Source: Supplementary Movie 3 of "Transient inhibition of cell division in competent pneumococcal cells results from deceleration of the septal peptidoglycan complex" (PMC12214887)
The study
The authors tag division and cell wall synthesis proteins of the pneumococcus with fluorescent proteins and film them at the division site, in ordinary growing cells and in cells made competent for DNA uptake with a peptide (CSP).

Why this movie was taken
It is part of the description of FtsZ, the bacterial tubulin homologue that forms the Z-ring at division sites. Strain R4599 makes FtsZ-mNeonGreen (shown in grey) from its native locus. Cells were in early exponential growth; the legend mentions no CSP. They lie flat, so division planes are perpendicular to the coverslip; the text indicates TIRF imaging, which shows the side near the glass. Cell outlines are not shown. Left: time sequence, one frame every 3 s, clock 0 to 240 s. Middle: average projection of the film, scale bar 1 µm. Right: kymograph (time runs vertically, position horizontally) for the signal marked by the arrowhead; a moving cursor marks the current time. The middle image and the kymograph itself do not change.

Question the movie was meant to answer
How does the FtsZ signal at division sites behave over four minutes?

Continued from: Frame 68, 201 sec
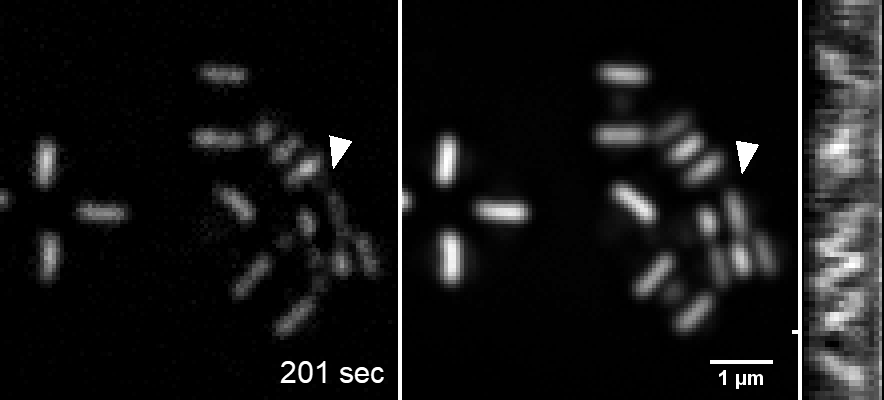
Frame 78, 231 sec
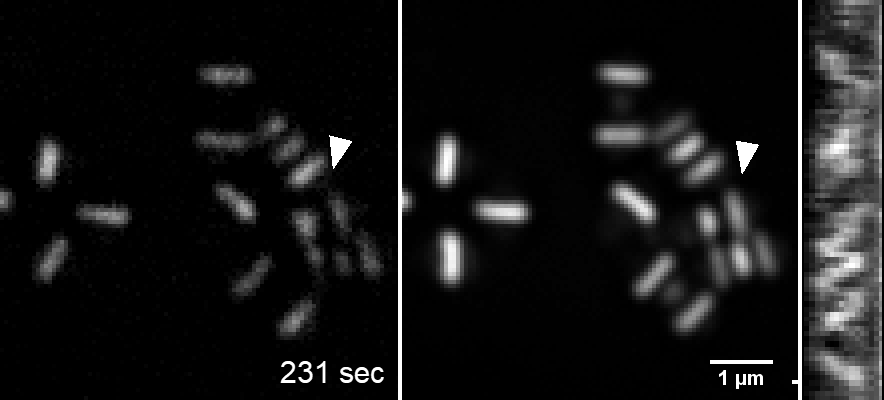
One isolated cell pivots while FtsZ keeps cycling. The lower of the three isolated rings tilts by about 15° in one step between 207 and 210 s, then creeps round by roughly another 10° by 231 s and does not return. The horizontal ring beside it tips by a few degrees, less clearly. The bar turns as a unit, so the cell probably swung on a contact that slipped or gave way, perhaps during daughter separation. Division planes are therefore fixed within cells, but not absolutely fixed in the field.

At the arrowed site, FtsZ returns at the far end by 207 s, and its centre shifts about 0.3 µm toward the arrowhead by 222 s (about 20 nm/s), brightening to a compact patch on the way before spreading and dimming. In the innermost right-hand band, polymer reappears at the far end by 213 s and moves about 0.4 µm toward the arrowed site by 231 s (20-25 nm/s). This is opposite to its three latest runs but repeats the run that began near 33 s, so this ring, too, probably holds filaments of both polarities.

The last oblique arc fills largely in place, while the brightest right-hand band fades. At the first oblique site, a patch near the parallel bands at 225 s begins to move away from them.

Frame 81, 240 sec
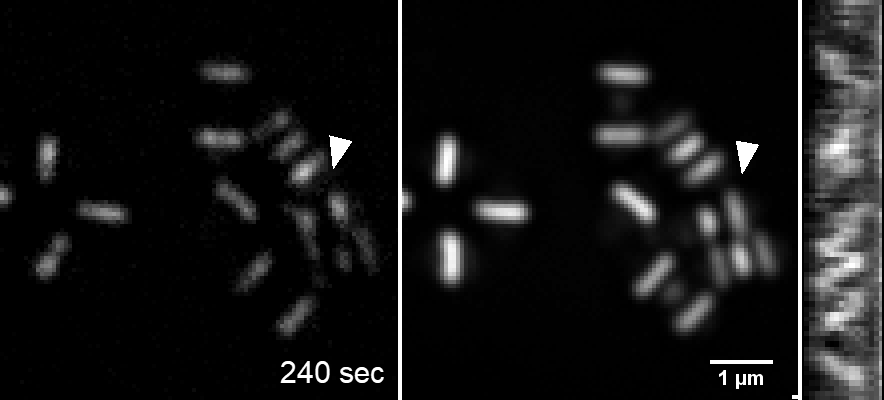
FtsZ is still being rearranged as the film ends, with no sign of settling into a static ring. At the first oblique site, the patch that began moving at 225 s continues away from the parallel bands, about 0.35 µm in all by 240 s (20-25 nm/s), then dims at the far part of the arc as faint polymer reappears behind it. The arrowed arc carries only a dim bar until 237 s, then gains a compact patch near mid-arc by 240 s. Filaments probably gathered, assembled or entered the TIRF field there, since one step is too short for much treadmilling. At the last oblique site, the polymer hardly moves, thinning only slightly at the arrowhead end. The outermost right-hand band thins in place.

The pivoted ring keeps its new tilt and the isolated rings stay occupied. Over four minutes, most sites persist while their filaments turn over: patches often run at about 15-30 nm/s, both ways, mixed with abrupt gains and losses. This fits treadmilling of several short filaments per ring, though proving it here would require showing that individual subunits stay put, as single-molecule imaging of pneumococcal FtsZ has done elsewhere (PMC6386697).

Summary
FtsZ polymerises into membrane-anchored filaments that form the Z-ring, the scaffold for septal and peripheral wall synthesis. In other work on pneumococcus these filaments treadmill both ways at about 30 nm/s while single subunits stay put (PMC6386697). Here most division sites carried FtsZ from 0 s, but its distribution within rings kept changing. Sparse arcs emptied and refilled: the arrowed arc was faint at 0 and 39 s, and filled at 45, 54 and 144 s. Patches ran along division planes at roughly 15-30 nm/s: at the arrowed site toward the arrowhead at 81-96 s, away from it at 105-114 s and 183-198 s, and back at 207-222 s. Other arcs gained or lost FtsZ within 3 s, so assembly, detachment or entry into the TIRF field probably contributed. The three isolated rings stayed occupied but developed and closed gaps, then dimmed, partly perhaps through bleaching. One swung by about 15° at 207-210 s and a further 10° by 231 s. Two short central bands faded out between paired rings, by about 120 and 180 s, so not every site persisted.

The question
Most division sites keep FtsZ for four minutes, while the filaments within them move and turn over in both directions. The movie answers this clearly for overall behaviour. The first oblique site runs away from the parallel bands at 21-39, 81-96 and 165-180 s and toward them at 120-135 s. The innermost right-hand band, whose changes match the kymograph shown, runs toward the arrowed site at 33-51 and 213-231 s and away from it at 123-150, 156-171 and 180-195 s. The movie answers only partly for mechanism. Treadmilling fits the runs, but single subunits are not seen, only the glass-facing arc is sampled, many runs are short and noisy, and abrupt changes at 9-12 or 42-45 s need something else.

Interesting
First, the short bands between the two upper parallel rings and between the two lowest oblique rings fade out while the flanking rings keep at least 60% of their signal and move apart by roughly 0.15-0.2 µm. FtsZ may be leaving closing septa; in other work most FtsZ moves to the daughters' equators before the wall enzymes follow (PMC6386697). I am confident of the loss, less of the cause. Longer films with membrane and cell wall labels would test it.

Second, occupancy differs with ring type. In the close-set three-band groups, the flanking bands empty, refill and show the clearest runs, while the middle bands and the isolated rings are steadier. The groups' outer bands also spread apart by about 0.1 µm, and in both the middle band dims. This resembles nascent rings, sparse and moving outward, beside dense septal rings whose motion TIRF cannot resolve well (PMC6386697). Cell tilt against the glass could contribute. Cell outlines, upright cells in microholes and total FtsZ per ring would separate these.

Third, polymer sometimes appears along most of an arc in one step. Filaments may assemble or attach together; I have low confidence because TIRF entry is possible. Faster whole-ring imaging, single-molecule tracking and GTPase-impaired FtsZ would help.

